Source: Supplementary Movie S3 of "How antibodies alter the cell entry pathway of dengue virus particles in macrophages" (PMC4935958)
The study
The authors follow dengue virus particles, with and without bound antibodies, in mouse macrophage-like P388D1 cells, using live imaging, inhibitors and mutant proteins to study how the particles enter.

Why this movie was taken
It is one of a set comparing cell behaviour under different treatments, including mock-treated cells given buffer only. Here the cells received immature dengue virus (rich in uncleaved prM protein) pre-coated with antibody; the paper's antibody for this virus is the human anti-prM antibody 3-147. The virus used for live imaging was UV-inactivated and labelled with the dye DiD, but the DiD channel is not shown, so virus particles cannot be seen. Green is eYFP-Actin, expressed in the cell by electroporation two days earlier. Single panel, one focal plane, spinning disk confocal, 63x objective, 37 °C, one frame per 4.5 s (about 30 min in all). No clock or scale bar is visible in the two frames supplied; the time of the first frame after virus addition is not stated.

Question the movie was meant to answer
How do the cell's outline and actin behave over time after antibody-coated immature virus is added?

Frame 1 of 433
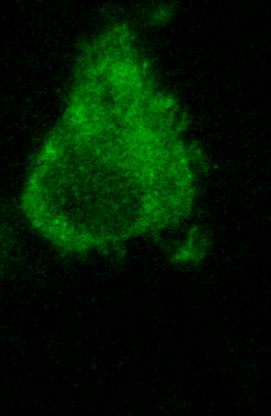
This is a mouse macrophage-like P388D1 cell, whose actin cycles between soluble monomers and filaments that stiffen the cortex and push out ruffles and filopodia. Immature dengue virus, its prM largely uncleaved, normally infects poorly; in other work, anti-prM antibody restores infectivity by bridging particles to Fcγ receptors on such cells. Clustered Fcγ receptors can signal through Src-family kinases and Syk to Rho-family GTPases and Arp2/3, building actin around the cargo. The movie asks whether antibody-coated virus makes the cell remodel its actin and outline, though the particles themselves are not shown.

At this point the cell is already asymmetric and its edge is uneven. It tapers from a broad end, where a large oval region poor in eYFP-actin is most likely the nucleus, to an actin-rich narrow end that may be a protrusion or a tail; one frame cannot say which. Much of the eYFP-actin is spread through the cytoplasm, as expected when the fusion marks monomers as well as filaments. Brighter cortical patches and short projections along one flank suggest local filament assembly or folded membrane. An actin-containing lobe beside the nuclear end is probably a protrusion joined outside this focal plane, or a neighbour's. With the time since virus addition unknown, none of this can yet be credited to the virus.

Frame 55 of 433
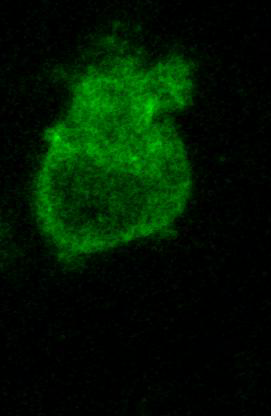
Over about four minutes the macrophage keeps remodelling its margin by local actin turnover; whether the whole cell also moves over the dish cannot be judged from the nucleus staying in place. Its narrow end blunts, and the shoulder beside it becomes the active site. An actin-rimmed loop rises there within the first 40 s, joins the margin, and by about three minutes the shoulder encloses actin-poor pockets. It is now a broad lobe overhanging a cleft lined with dense actin. The loops are probably curved ruffles or cups cut in cross-section, built by Rac and Arp2/3; blebs regaining a cortex could look similar. Such folds can close into macropinosomes, but no sealed vesicle can be followed inward here.

At the nuclear end, the lobe seen earlier disappears. A small loop buds from the margin by 40 to 60 s, and an actin-rimmed ring stands just outside it from about 85 to 150 s, then becomes a pointed corner of the cell body. This favours the cell's own ruffles, joined to it outside this plane, over a neighbour. The margin there is now smoother, with a continuous cortex, and changes less than at the start. Macrophages also ruffle spontaneously, so the virus's contribution remains unproven.

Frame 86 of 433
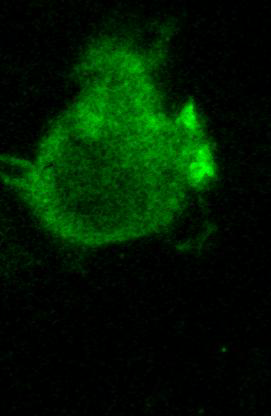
The macrophage shifts its protrusive activity from the shoulder to the flanks beside the nucleus over about 2.3 minutes. The shoulder lobe thins within the first minute to a finger-like process, then fades to a faint strand as the cleft below it opens out, so that ruffle was transient and has probably been disassembled or moved out of focus.

Its replacement comes quickly. A fine spike on the flank becomes a thin, actin-edged loop, and about 20 s later two dense eYFP-actin clusters stand there, far brighter than the cytoplasm. That suggests intense local assembly, probably Arp2/3-driven, though a ruffle folding on itself would also concentrate the signal. Fcγ-receptor clustering could trigger such a patch, but without the virus channel spontaneous ruffling fits equally well.

On the opposite flank, short projections give way to two slender processes. The margin there has not withdrawn, favouring filopodia or the two walls of a ruffle over retraction fibres.

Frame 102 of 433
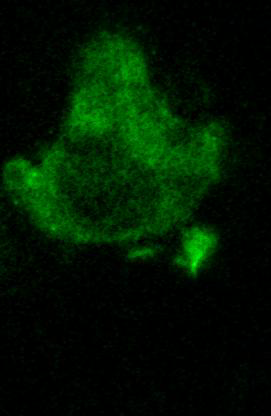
The macrophage disassembles one actin-rich ruffle while building others around its nuclear end, all within about 70 s and with its nucleus nearly still. The two dense clusters on the flank join into a continuous actin band along the margin by about 35 s, then the band shortens and dims as the flank is left as a broad lobe. This fits a folded ruffle spreading out and then losing filaments, though tilting out of focus could contribute.

Just beyond this flank, a faint strand thickens into a patch, rounds into a ring with an actin-poor centre by about 50 s, then becomes a dense, pointed mass. It is probably a cup or curled ruffle joined to the cell outside this plane. It stays outside the cell body, so uptake is not shown.

On the opposite flank, the paired processes give way to one, which curls into a loop and becomes a hollow lobe on the margin. That now favours a ruffle over separate filopodia. Nothing here ties these sites to virus.

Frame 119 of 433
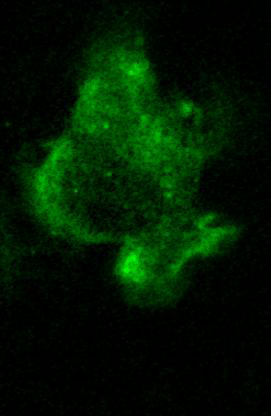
The macrophage now pushes a broad lobe out from its nuclear end, and the actin masses that looked detached prove to be part of it. Beside the dense mass, the small strand thickens and rounds into a ring with an actin-poor centre by about 50 s, while the mass stretches into a band with a spike. Dimmer cytoplasm fills in between them and the nucleus from about 40 s, and by 75 s they edge one continuous protrusion. This supports the earlier idea of ruffles joined outside the plane, now probably spreading or settling into it. The ring's centre fills with actin without moving inward, so a cup may have closed or simply folded; uptake is still not shown.

On the flank across the nucleus, the hollow lobe collapses to a point by 40 s, then is drawn back into a thick actin-rich cortex. The other flank's lobe fades, leaving a small actin-edged loop higher up. Small cytoplasmic puncta appear late, possibly actin on vesicles, but a focus change could also reveal them.

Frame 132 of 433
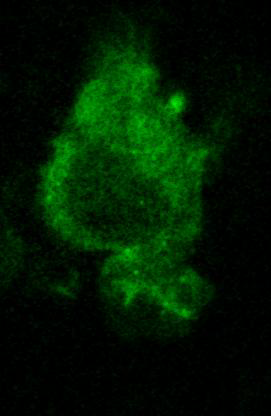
The macrophage spreads its nuclear-end protrusion outward while taking apart the dense actin that built it. The filled ring dims from the start and by about 40 s has dispersed without releasing a vesicle inward, so a spreading or folded ruffle now seems likelier than a closed cup. The neighbouring band narrows to a spike by about 25 s, then shrinks to a blunt corner by 40 s, as its filaments are lost or leave the plane.

Meanwhile the lobe's dim edge advances steadily for about 50 s, then stalls. New actin patches appear inside it from about 30 s and join into a jagged ridge, with an actin-poor pocket beside it. This is probably a fresh ruffle on the lobe's surface, built from recycled monomers; contraction of the lobe's cortex is possible.

On the flank, the small loop condenses into a bright knob, perhaps a collapsed ruffle. The late puncta noted before do not persist, so they are weak evidence for vesicles.

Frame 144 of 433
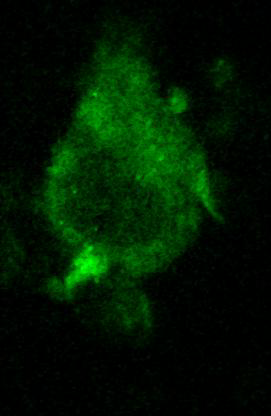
The macrophage dismantles the ridge on its nuclear-end lobe, then draws much of the lobe back while building a denser actin structure beside its base. The ridge disperses by about 18 s while the lobe is still broad, which favours a short-lived ruffle over cortical contraction. The lobe then narrows, and by 45 s a smoother margin runs around the nucleus, leaving a dim, thin-edged remnant, perhaps a sheet partly out of focus.

Short projections at the lobe's neck precede a patch of eYFP-actin just outside the margin at about 27 s. It brightens sharply within 9 s, then lengthens outward and meets the cell body. Such speed suggests a burst of filament assembly, probably Arp2/3-driven, though a ruffle folding or tilting into the plane would also concentrate actin. It does not move inward as a vesicle, so uptake is still not shown.

On the far flank, a dim fringe spreads, then sharpens into a spike by 45 s, probably a ruffle seen edge-on. The bright knob persists but dims and broadens.

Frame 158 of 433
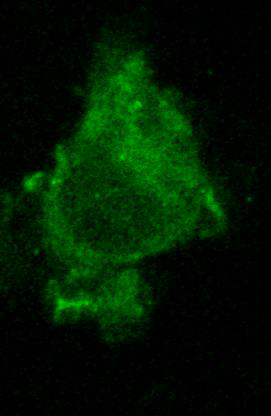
The macrophage opens its dense actin patch into a curved sheet and joins it to the remnant lobe beside it, within about a minute. The patch thins to an oblique bar by about 22 s, then arches and by 54 s borders an actin-poor pocket. By 63 s a short bright bar spans the outer side, reaching the lobe. This favours a folded ruffle unfolding into a cup-like form; a macropinosome could form this way, but closure and inward movement are not seen.

The lobe was not simply being withdrawn, as I suggested: it rounds up with a thin rim by 22 to 32 s, then gains actin and becomes angular. A bleb rebuilding its cortex or a ruffle entering the plane would both fit.

On the far flank, the knob merges into a broad shoulder, and the spike hooks, then gains a web at its base, supporting a ruffle edge. Across the nucleus, a new patch brightens outside the margin from 54 s, probably another ruffle.

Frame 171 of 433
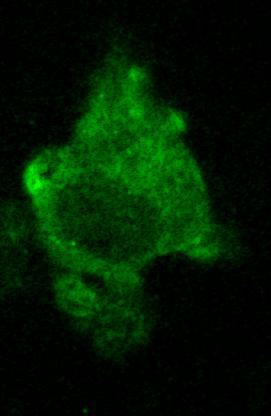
The macrophage curls a ruffle into a cup beside its nucleus, the clearest candidate for an uptake structure so far. The patch outside the margin gains a neck to the cell body within 9 s and thickens into a spiky cluster by 18 s, supporting the ruffle reading. By about 30 s it opens into a notch between two walls. The outer wall arches over, and by 58 s an actin-poor space looks enclosed behind a dense outer rim. Rac and Arp2/3 probably drive this, as in macropinocytic or Fcγ-receptor cups, but one plane cannot prove sealing, and no virus is visible to tie it to.

At the nuclear end, the bar compacts into a dense block by 18 s, then loses actin as the neighbouring lobe spreads into a dim sheet. The pocket between them and the body narrows, perhaps only a gap between folds.

On the far flank, the webbed spike fills in, then gives way to a low foot with a faint fringe, probably ruffle turning to spreading.

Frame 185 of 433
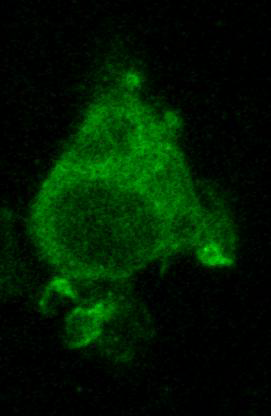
The macrophage takes its cup beside the nucleus apart, so this best candidate for uptake now looks more like a ruffle that regressed. Dense actin fills its actin-poor space within 5 to 15 s; the fine dark line that remains there is a fixed imaging mark, not a slit in the cup. A small, thin-walled loop rises from its top by about 18 s and is lost, the dense patch sheds actin by about 30 s, and a brief spike and frayed edge give way to a smooth margin by 45 to 54 s. A closed macropinosome also sheds its actin, but no vacuole can be followed inward. In other macrophages with PI3-kinase blocked, ruffles can look closed and still fall back into the surface (PMC8355319).

At the nuclear end, actin assembles again as the dim lobe fades. The pale block sharpens into branching folds by 20 to 30 s, then by 54 s resolves into a hook and a ring, probably one ruffled sheet cut twice by the plane.

Across the nucleus, the foot was not settling into spreading, as I suggested: it grows spikes, then by 54 s a thin-rimmed lobe with a dense, ring-like corner. Activity thus moves between sites within a minute, fitting local bursts of Rac and Arp2/3 activity, with no visible link to virus.

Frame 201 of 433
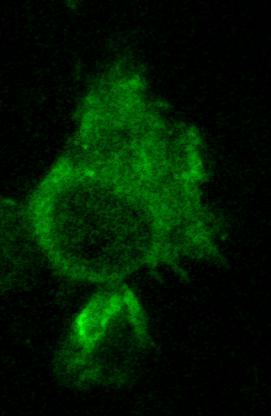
The macrophage spreads the actin of its dense flank corner across a broader, ragged margin while building a two-walled structure at its nuclear end. The corner tightens to a point within 14 s, opens into a loose ring by 36 s, then disperses, as cytoplasmic eYFP-actin fills the thin-rimmed lobe beside it. From 50 s a new actin ridge lines the flank above and bulges outward by 72 s, probably a fresh Arp2/3-driven ruffle. Slender projections also sprout near the nucleus, perhaps filopodia.

At the nuclear end, the hook widens into an arch joined to the ring by 36 s, supporting one connected sheet, then shrinks and is lost. The ring extends into a thick wall, and a thin strand appears opposite it around 36 s and thickens. By 72 s the walls meet at the cell body around an actin-poor space. This could be a cup, or the dim lobe rebuilding its cortex, since it already occupied this area. The far side is not clearly sealed, and nothing moves inward, so uptake remains unproven.

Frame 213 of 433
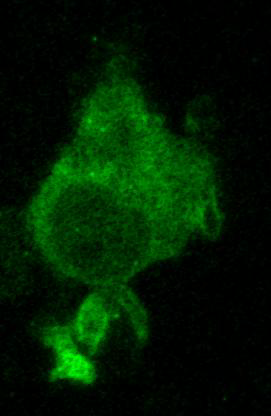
The macrophage shifts actin assembly from the base of its nuclear-end structure to the far edge of the dim lobe. The thick wall and its partner lose actin as a patch sharpens at that edge by 18 to 27 s, becomes a zigzag band by 36 s, then a dense block by 54 s. This suggests a new Arp2/3-driven ruffle folding up, probably using recycled monomers, though tilting into the plane would also concentrate signal. The thick wall narrows into a spindle-shaped loop, while the space between the walls stays open outward, weakening the cup reading. The loop does not move inward, so it is probably a folded sheet cut through.

The ragged flank quietens: its ridge and the slender projections near the nucleus are lost by about 36 s, leaving a smoother margin, so the projections were short-lived. A rounded, actin-poor area appears inside this flank at 36 s but is gone 9 s later, too brief to call a macropinosome. A thin strand then opens into a small loop, probably another ruffle.

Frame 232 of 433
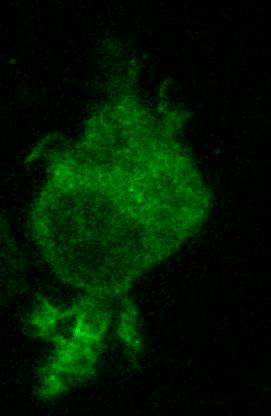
The macrophage links its dense actin block to the neighbouring loop, then spreads this actin into a wider, folded sheet at its nuclear end. The block meets the loop by about 14 s and forms a continuous, spiky structure by 27 s, supporting the idea of one sheet cut twice by the plane. It opens into a mesh by 45 s and is much dimmer by 86 s, probably as filaments are lost or spread out. Meanwhile a dim fringe beside it gains actin from about 58 s, and a strand then bridges it to the loop's base around an actin-poor gap. This could be a cup, but a gap between folds fits as well.

On the flank, the small loop rounds into a lobe by 27 to 45 s and is absorbed into a smooth corner, so it was a ruffle that regressed without a visible vacuole. New ruffling starts elsewhere: slender projections near the narrow end, and across the nucleus a patch at 58 s that becomes a thin arched process by 86 s.

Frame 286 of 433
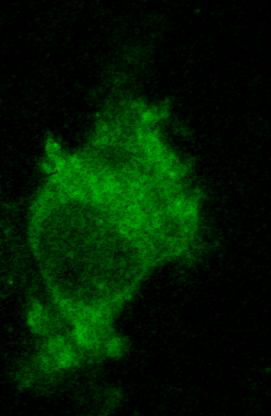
The macrophage replaces its folded nuclear-end sheet with a compact, actin-rich foot over about four minutes. The bridged gap beside the sheet is lost by about 80 s with no vesicle moving inward, so it was probably a gap between folds. The wall opposite the sheet fades, and from about 36 s a dim lobe swells just beyond its tip, thin-rimmed by 80 s. The lobe elongates by 120 s, becomes densely actin-filled by 160 s, then shortens to a knob against the foot. That order fits a bleb rebuilding its cortex before retracting better than earlier lobes did, though a ruffle sheet collapsing remains possible. The sheet's other side extends a slender process from about 60 s, which is later drawn into clumps beside the foot.

On the flank nearer the nucleus, a thin loop at 120 s gives way to a broad shoulder by 155 s. A second hook rises there by about 170 s, curls into a ring by 207 s and merges into the shoulder, so this site ruffles twice. Across the nucleus, the arched process folds back and regresses, then a spiky cluster replaces it.

An actin-poor zone persists between nucleus and narrow end. It could be a large vesicle, organelles or a surface dip; no cup can be traced into it.

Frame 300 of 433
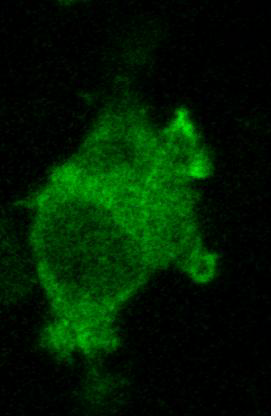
The macrophage draws in its foot at the nuclear end while starting two new ruffles on one flank, within about a minute. Near the narrow end, the actin band along this flank dims as a faint lobe outside it gains filaments. The lobe curls by about 31 s and carries a dense actin cap over a small ring by 40 s. By 63 s the actin has spread into two dense patches edging a web of cytoplasm joined to the body. This looks like a ruffle curling and then unfolding, probably built by Arp2/3.

At the corner nearer the nucleus, a faint loop at 31 s becomes a hooked process, then by 63 s a sharp ring around an actin-poor centre. It could be a cup or a curled ruffle, but it remains outside the body, so uptake is not shown.

The foot's extended tip is withdrawn by about 40 s, and the knob merges with it. Across the cell, the spiky cluster opens into a loop by 22 s, then regresses. The actin-poor zone near the narrow end persists, still with no visible route in from a cup.

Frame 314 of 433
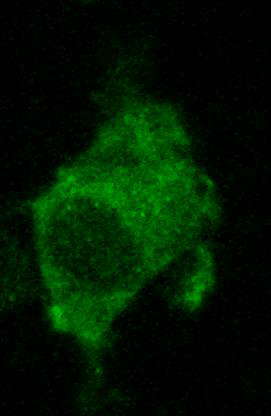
The macrophage flattens the two ruffles it had just raised on one flank, spreading their actin into a broader margin. Near the narrow end, the dense patch closer to the nucleus is lost by about 22 s as a dim fringe of cytoplasm extends beyond the flank. The other patch lengthens into a finger-like fold by 22 s, dims by 40 s and merges into a blunt shoulder by 54 s. This probably reflects filament loss and spreading, though leaving the plane could contribute.

The ring near the nucleus narrows within 9 s, becomes a dense, forked fold by 22 s, then loosens into a curved flap. It never moves inward, so a curled ruffle now fits better than a closing cup. Small actin-poor gaps then appear along the new margin, one with a partial actin rim by 63 s. They could be tiny cups or spaces between folds.

The foot narrows to a taper with actin concentrated at one corner, leaving a thin strand beyond its tip, probably a retraction fibre. The actin-poor zone near the narrow end becomes less distinct.

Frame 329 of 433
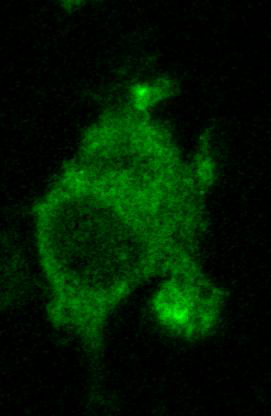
The macrophage expands the curved flap beside its nucleus into a large, actin-rich lobe, its strongest local assembly in several minutes. The flap widens around an actin-poor gap by about 13 s, gains a small outer ring by 22 s, and by 31 s a thin bridge to the body appears to enclose the gap. Actin then masses on the inner wall by 45 s, while cytoplasm fills the gap and broadens the neck. A ruffle folding back and fusing its walls could trap fluid, as in macropinocytosis, but no dark vacuole moves inward, so infilling between folds is likelier.

At the narrow end, a spike hooks, curls into a loop by 31 s, then compacts into a dense patch on a thin neck, probably another Arp2/3-driven ruffle. On the flank between these sites, the partly rimmed gap opens outward and leaves a slender projection, so it was not a closing cup. The foot's actin-rich corner dims, suggesting turnover that could recycle monomers to the new sites. None of this can be tied to virus.

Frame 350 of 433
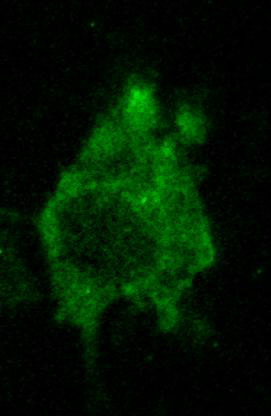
The macrophage takes apart its large lobe beside the nucleus and folds it back into the cell body over about 95 s, while its narrow end gains actin. The lobe's dense inner patch disperses within 18 s into an arc around an actin-poor gap. A small ring sharpens at the outer corner by about 31 s, lengthens into a loop by 45 s, and sits on the margin by 63 s as cytoplasm fills the neck. By 81 s the site is a broad taper with a thin actin rim, then only a short projection and a notch. No dark vacuole is left behind, supporting infilling of a ruffle over fluid uptake.

At the narrow end, a thin-rimmed lobe beside the dense patch appears by 45 s and is lost by 81 s, while the patch's neck thickens into a broad tip. Nearby on the flank, a new patch grows into a rounded knob, probably an Arp2/3-driven ruffle joined outside the plane. The thin strand at the foot persists, fitting a retraction fibre.

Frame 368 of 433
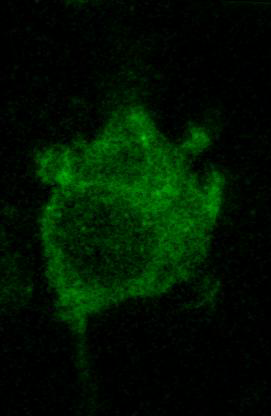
The macrophage draws in its actin-rich narrow end while raising new ruffles on both flanks, with its nucleus nearly still. The narrow tip shortens and dims gradually over 81 s, suggesting filament loss with retraction, though leaving the plane could add to it. Beside it, the separate knob gains a thin link by 27 s, joins the body by 40 s, then shrinks onto a neck, confirming that it was part of this cell.

Across the cell, a short projection at the shoulder near the nucleus grows into a thin-edged lobe by 54 s, then a rounded one with a dense base. On the opposite flank, the corner becomes scalloped by 40 s. A dense patch forms above it by 54 s and stretches into a dimmer, upright wall by 81 s, probably an Arp2/3-driven ruffle spreading out.

The projection below the nucleus swells into a lobe by 27 s, then regresses to a smooth margin. A curved strand left outside is probably a ruffle edge or retraction fibre. No vesicle moves inward from any site.

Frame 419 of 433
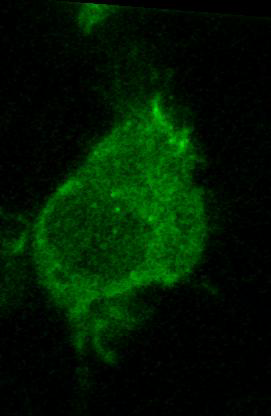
The macrophage passes through a quiet spell, then restarts ruffling at new sites over about 3.8 minutes. The shoulder lobe, the knob and the flank wall are taken back early. The curved strand below the nucleus joins the corner as a hook by 40 s, forms a ring by 77 s, then a plain taper that is gone by 153 s, so it was a ruffle edge rather than a retraction fibre. The margin is smoothest around 112 s, though a focus shift may contribute.

Beyond the narrow end, separated from it by only a dim haze, an actin-rimmed ring appears by about 36 s, stays hollow for over a minute, then collapses into a dense patch by about 125 s. It lies at the edge of the imaged field, so it may be a ruffle of another cell or part of this cell joined outside the plane.

Activity then returns to this cell: spikes on the nuclear flank, a small ring by the foot at 165 s that fills to a dense patch by 180 to 194 s, and beside it a small lobe that spreads into a sheet with a curled actin edge. In the last 36 s the narrow end gains a sharp actin ridge, probably Arp2/3-driven. Small puncta over the nuclear region could be actin on vesicles, but none can be traced inward from a ruffle.

The tilting image border shows that the movie was aligned, so a still nucleus cannot rule out migration.

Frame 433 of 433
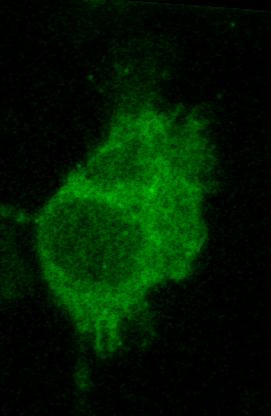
The macrophage ends the movie still ruffling, trading the sharp actin ridge at its narrow end for a broad, ragged fringe. The ridge breaks into patches and is largely lost by about 22 s. From 31 s dimmer cytoplasm spreads beyond that flank, and short spikes edge it by 63 s, as if filaments are being redistributed into a wider sheet.

Below the nucleus, the sheet beside the foot rounds into a thin-rimmed lobe by 22 s as its curled edge is lost and actin gathers in the foot. Two dense patches stand there at 31 s, then dim. By 54 s the lobe is shrinking and slender parallel projections replace them, either filopodia or ruffle folds cut edge-on. On the flank facing the faint neighbour, a slender process points toward that cell from about 20 s and is still there at the end, perhaps a filopodium.

The nuclear puncta are mostly gone by 22 s, weakening the vesicle reading. An actin-poor zone stands out toward the narrow end, probably an organelle-rich region or large vacuole, though a focus change could reveal it. Across the movie, most ruffles rise and regress within a minute or two. The study's mock-treated cell shifts its margin less than half as much in the same time, which fits a virus effect, but with one cell each and no virus channel neither cause nor uptake is shown.

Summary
This macrophage keeps moving actin between soluble monomers and filaments, so its margin is rebuilt while the cell stays a broad, nucleated body with a narrower end. Local assembly, probably driven by Rac and Arp2/3, raises ruffles that curl, fold, spread and regress, mostly within one or two minutes.

The first five minutes are the calmest: activity lies on the shoulder near the narrow end, and the margin is compact and smooth at about 3 to 5 min. Large, dense ruffles begin on the flanks at about 6 min. From about 8 min the cell pushes a large lobe from its nuclear end, where dense actin folds form and disperse repeatedly until about 17 min. A compact foot replaces them by 21 min. A cup-like ruffle beside the nucleus appears by 12.8 min and is gone by 13.8 min. Another flank ruffle swells into a lobe at 23–25 min and folds back by 26 min. The margin is briefly smooth again near 29.5 min, before spikes and ruffles return through to 32 min. Several folds enclosed actin-poor spaces, but no sealed vesicle could be followed inward.

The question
The movie answers how outline and actin behave. In frame 1 the cell is uneven and tapered, in frame 132 it carries a broad lobe with ridged actin, in frame 201 a two-walled structure and spiky flank, in frame 314 a tapered foot and curved flap, and in frame 433 a ragged fringe and fine projections. The area gained and lost at the margin in 45 s is about 9 to 16% of the cell in the first five minutes and about 20% for most of the rest. Very dense actin patches are rare before about 5.5 min, common until about 20 min, and scarce in the last five minutes, although the margin keeps moving.

The study's mock-treated cell, imaged the same way, changes about 8% per 45 s against a median of 19% here. It keeps a mostly smooth margin, with one dense knob that lasts about 12 min. Cells given antibody-coated standard virus in the companion movie also ruffle strongly, though one dimmer cell there shows mainly short spikes. This supports extensive ruffling after antibody-coated virus, as the legend states. It does not prove cause here: there is one cell per condition for this measure, no pre-treatment period and no visible virus. The movie is aligned, so migration cannot be judged.

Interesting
Ruffling rises several minutes into the movie and its densest phase later wanes. The rise and fall are measured; the delay could reflect virus binding and receptor clustering, or chance in one cell. Many cells imaged from before addition, with virus visible and receptor-blocked or antibody-only controls, would separate these.

The nuclear end assembles actin repeatedly at nearly the same place, often as other sites regress. A persistent polarity cue, or competition for limited Rac activity or monomers, could explain this. The recurrence is fairly certain; competition is a guess. Imaging a Rac sensor with edge-activity correlation, before and after Arp2/3 inhibition, would test it.

An actin-poor zone lies between nucleus and narrow end from about 14 min and is visible, more or less distinctly, to the end. It could be a large vacuole, an organelle cluster or a surface dip. Confidence is low, because focus may contribute. Fluid-phase dextran, organelle markers and z-stacks would separate these.

A thin actin process reaches from the nuclear flank toward the faint neighbour at about 22.4–23.2, 25–27 and 31.5–32.4 min; a different strand trails from the foot and is probably a retraction fibre. The first could be a filopodium or an intercellular bridge; its attachment is uncertain. A membrane dye, z-stacks and differently labelled cells would show whether it connects them or carries material.

